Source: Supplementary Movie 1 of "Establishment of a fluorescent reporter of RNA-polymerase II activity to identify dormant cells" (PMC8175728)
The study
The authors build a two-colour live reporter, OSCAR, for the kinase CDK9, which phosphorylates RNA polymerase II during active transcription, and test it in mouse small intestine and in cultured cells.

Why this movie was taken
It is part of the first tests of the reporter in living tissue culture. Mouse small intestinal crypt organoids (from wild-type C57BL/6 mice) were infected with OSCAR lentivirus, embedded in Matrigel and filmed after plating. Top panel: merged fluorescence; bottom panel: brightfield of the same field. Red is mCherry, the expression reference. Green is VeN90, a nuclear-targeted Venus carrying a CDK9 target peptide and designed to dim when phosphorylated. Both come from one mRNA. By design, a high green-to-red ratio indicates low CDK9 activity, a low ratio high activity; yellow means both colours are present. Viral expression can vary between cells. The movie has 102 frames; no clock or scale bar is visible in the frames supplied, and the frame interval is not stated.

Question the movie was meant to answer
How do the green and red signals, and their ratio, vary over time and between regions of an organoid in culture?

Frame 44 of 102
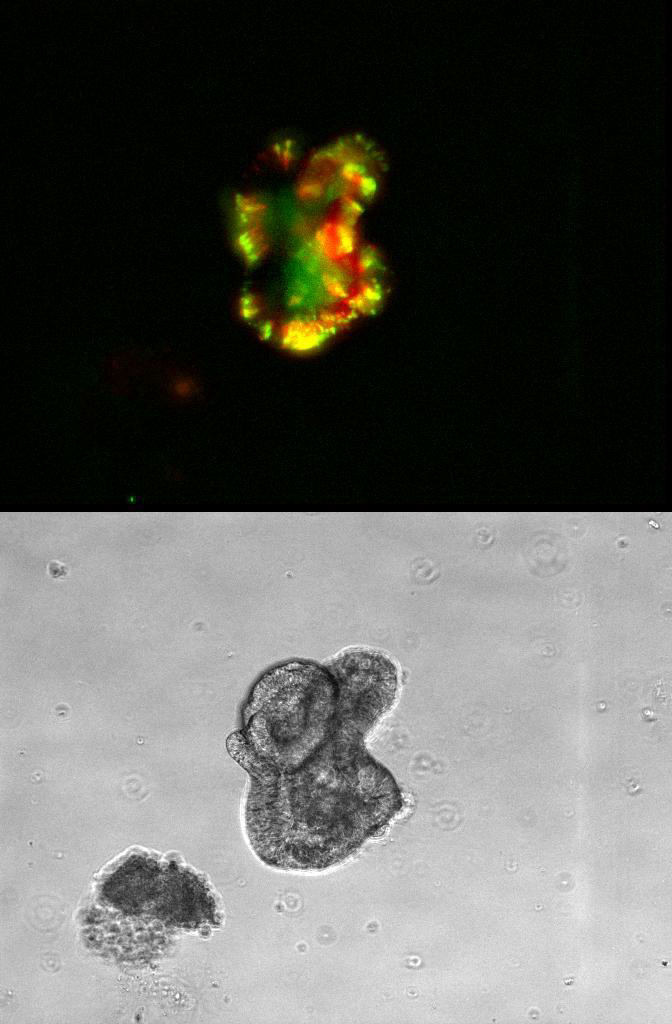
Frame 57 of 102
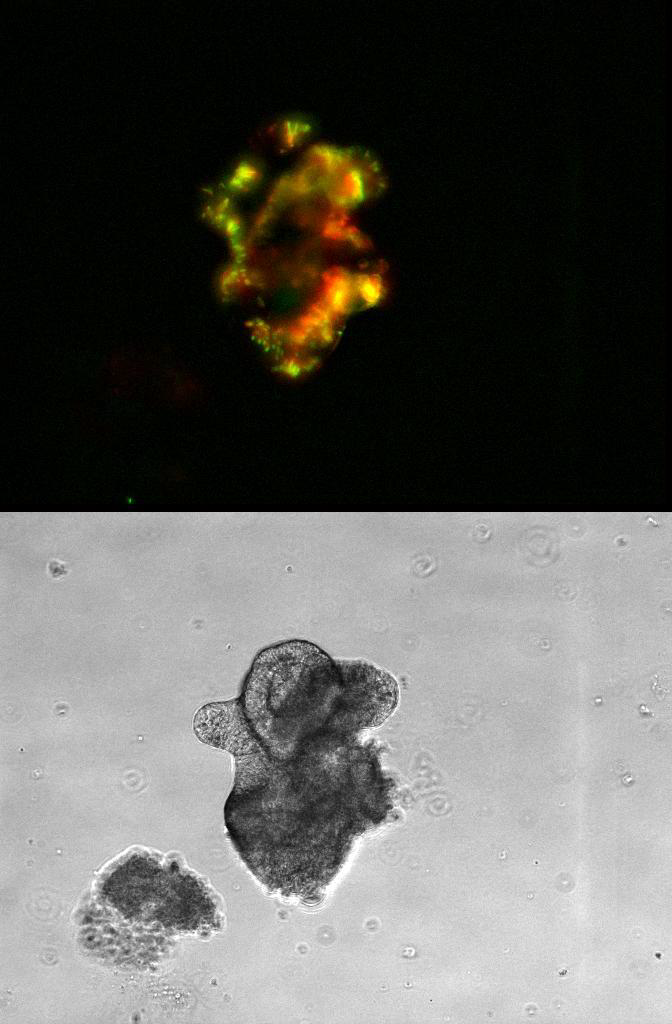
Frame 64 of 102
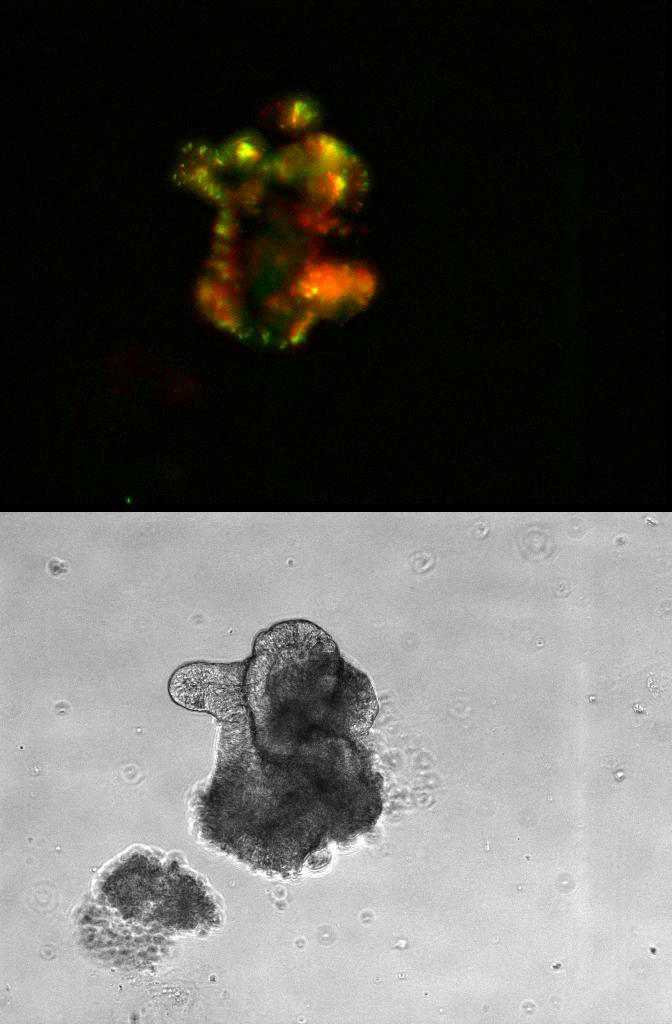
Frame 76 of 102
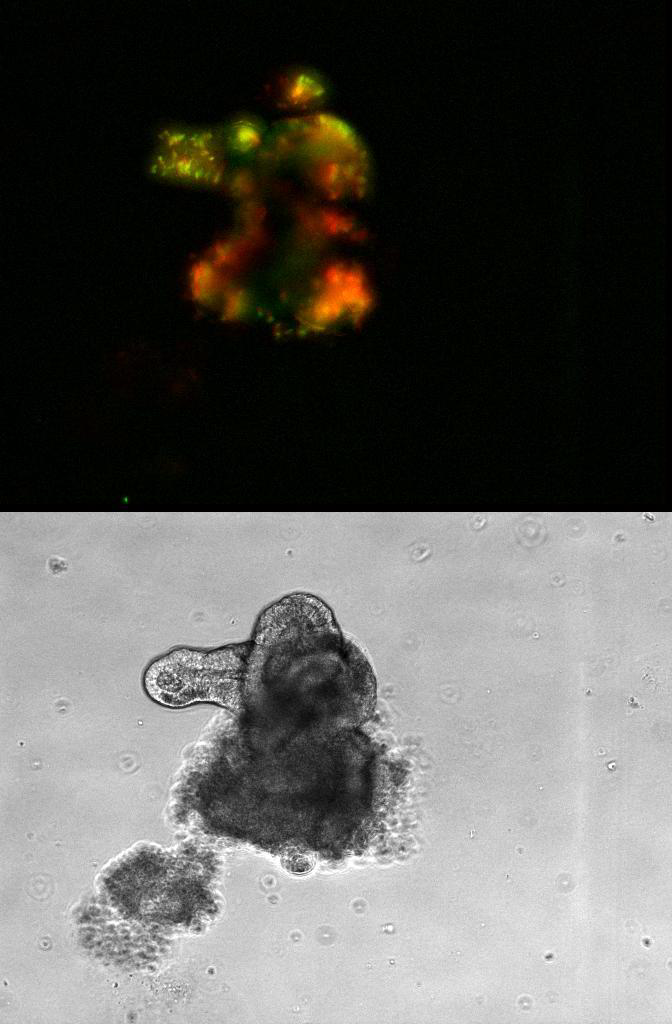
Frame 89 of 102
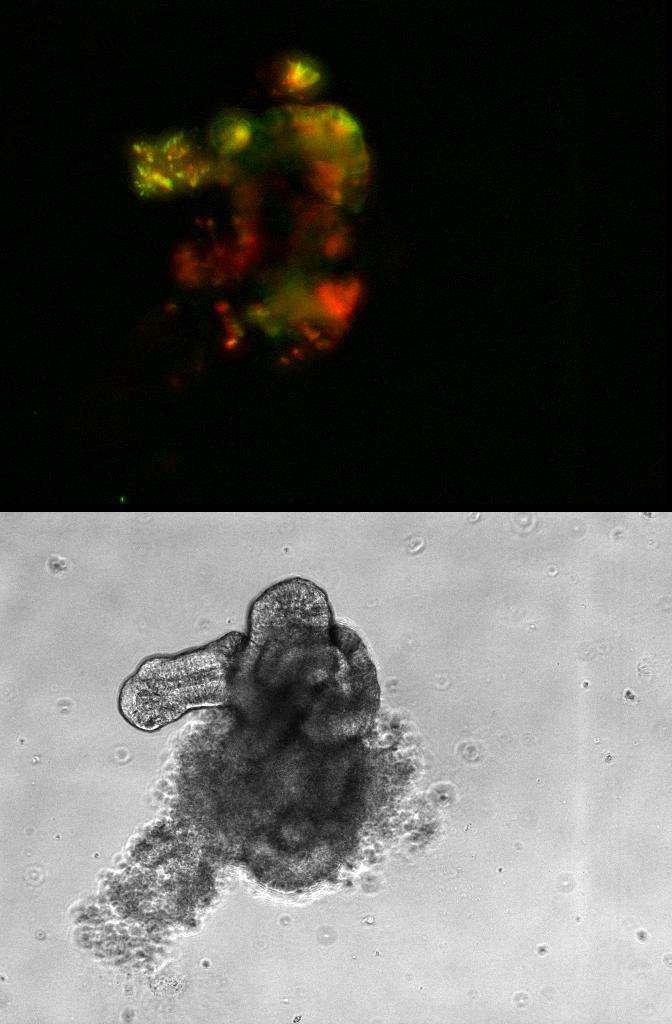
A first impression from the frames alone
A compact reporter-positive patch stays at the bud tip while the bud lengthens, leaving an unlabelled shaft. Seen: a small fan of VeN90-rich and mCherry-rich streaks marks the upper chamber's apex by about frames 41-47, well before the second bud rises (about frame 76). It still sits at the tip at frame 102. It remains one small patch, and the bud wall behind it carries little reporter although brightfield shows it lengthening. Known: in intestinal crypts, dividing stem cells near the base send progeny up the wall, so a labelled tip clone would be expected to leave a labelled ribbon. Inference: the patch may be slow-cycling or post-mitotic (for example Paneth or dormant cells), while unlabelled neighbours or incoming chamber wall build the shaft. That bears on the reporter's purpose of finding dormant cells. Mosaic infection, silencing in progeny or out-of-plane progeny could mimic it.

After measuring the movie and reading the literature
Glowing patch at bud tip slowly enlarges
In the one organoid filmed, a glowing patch does stay at the tip of a growing bud, but it more than doubles in area rather than staying small, so it looks more like an ordinary expanding group of labelled cells than resting ones, although no cell division could be seen.

A mouse gut organoid infected with a two-colour reporter grows several buds. The first reader noticed a bright patch at the tip of the upper bud and a dark wall behind it, and suggested that the patch is slow-cycling or post-mitotic. The evidence is one patch in one movie. The decisive tests (3D tracking, EdU, cell-type stains) cannot be run here, and my count of nuclei is inconclusive.

The location is right. The cluster is visible from about frame 26, before the bud rises. It stays within about 11 pixels of the tip while the tip advances more than 100 pixels, with no stage drift. A dim band between patch and body widens from 8 pixels at frame 76 to 26 at frame 102. Dim red cells flank the patch, so the surroundings are not wholly unlabelled.

The claim that the patch stays small is wrong. Its area rises 2.7-fold and its width from 21 to 34 pixels while the bud narrows. Strong synthetic blur of the early frames reaches 551 pixels, against 813 late, so defocus may supply much of the change but not all. Total green rises 5.6-fold. Against steady growth, area is flat over frames 26-42. Nuclear maxima appear to rise from 3-4 to 7-12 in single frames, but noise can mimic this, and averaged frames give 3-5 until frame 82 and only 4-8 afterwards.

The best explanation, at about 60%, is a mosaic labelled group expanding locally. From the figure's time labels the growth takes about 32 hours (inferred), enough for one or two divisions given a published cell-cycle fit starting near 12 hours. Published tracking shows lineages near the crypt bottom expanding in this way; sisters often stay neighbours, although interspersion is also common. Division and clonality are untested. Reporter switch-on is the main rival.

The colour does not decide the matter. The text calls yellow cells intermediate, but Fig. 2c shows VeN90-high, mCherry-positive cells at a fixed bud tip that stain low for active polymerase. A resting subset is therefore not excluded.

The dark stalk does not require dormancy: labelling was patchy, and the right flank lost red early, though a bright lobe also moved away. Fluorescence is a maximum projection while brightfield is one section, so the panels cannot be matched cell to cell.

The paper says crypts form at VeN90-high spots and shows this bud in Fig. 2h, but highlights another. The finding is ordinary, and the dormant reading is not supported.

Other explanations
1. Reporter switch-on or rising expression in pre-existing cells, without division: about 15%. For: brightness rises with area; the paper reports VeN90 up-regulation at budding sites. Against: mCherry rises too (patch mean 105 to about 165).
2. Slow-cycling, Paneth or dormant patch (first reader): about 12%. For: tip position; averaged maxima nearly flat to f82; in Fig. 2b-c, cells at a bud tip that are high in VeN90 and positive for mCherry stain low for RNApII-pSer2, so a yellow patch could be low in transcription; in the OSCAR mouse, OSCAR-high cells are Ki67-negative (Fig. 3f). Against: the patch enlarges; the movie text calls yellow cells OSCAR-med, and sorted OSCAR-med cells match active stem cells. A resting core inside an expanding patch is not excluded.
3. Optical effect alone (defocus, rotation): about 10%. For: blur gives a 1.6-fold area rise. Against: 551 px blurred versus 813 observed.
4. Others, about 3%.
Stalk: never labelled, diluted, silenced or down-regulated are all open. The right-flank red loss fits fading but is confounded by a bright lobe moving away. Out-of-plane progeny is less likely because fluorescence is a maximum projection of about 20 sections, but depth outside the stack or scattering remains possible.

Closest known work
Nearest: PMC9708068 (opened, passages). All cells tracked in mouse intestinal organoid crypts; lineages starting near the crypt bottom typically keep proliferating and expand, and a few non-dividing, Paneth-like cells sit there. Same: a tip group that expands. Differs: 3D nuclear tracking, no OSCAR, divisions seen directly. What is left as new: only that one OSCAR-labelled patch does this in one movie.
PMC6023609 (opened, passages): daughters in intestinal organoids often intersperse at division, some stay adjacent; contiguous patches arise when cells are less elongated. This partly speaks against a contiguous patch being a freely dividing clone.
PMC5702049 (opened, passages): about 70% of sisters stay neighbours, 30% separate.
PMC9388485 (abstract only): light-sheet lineage trees of intestinal organoids.
PMC8175728 (source, opened): crypts form at VeN90-high spots.

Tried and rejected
Fixed-threshold red area: mask merges with the neighbouring lobe. Particle-based drift: debris is displaced; the static right-hand box was used. Single-frame nuclear counts as proof of division: weakened, because noise on a smooth envelope can mimic them. First frame-to-frame matching of maxima: failed its own positive control (early visible nuclei matched 2 of 4 and 1 of 5 at sigma 2), so not used. Second matching with patch-based alignment: good in several early frames (3/3, 4/4) and at f101 (7/8), but 0/2 at f38 and 1/4 to 2/8 at f74-86, so late nuclei are only partly reproducible. G/R ratio as a CDK9 readout: red saturation and merged masks. Left-flank red: no clear trend. One script failed on a library argument. Searches on silencing, slow-cycling cells and Confetti clones gave no closer match.

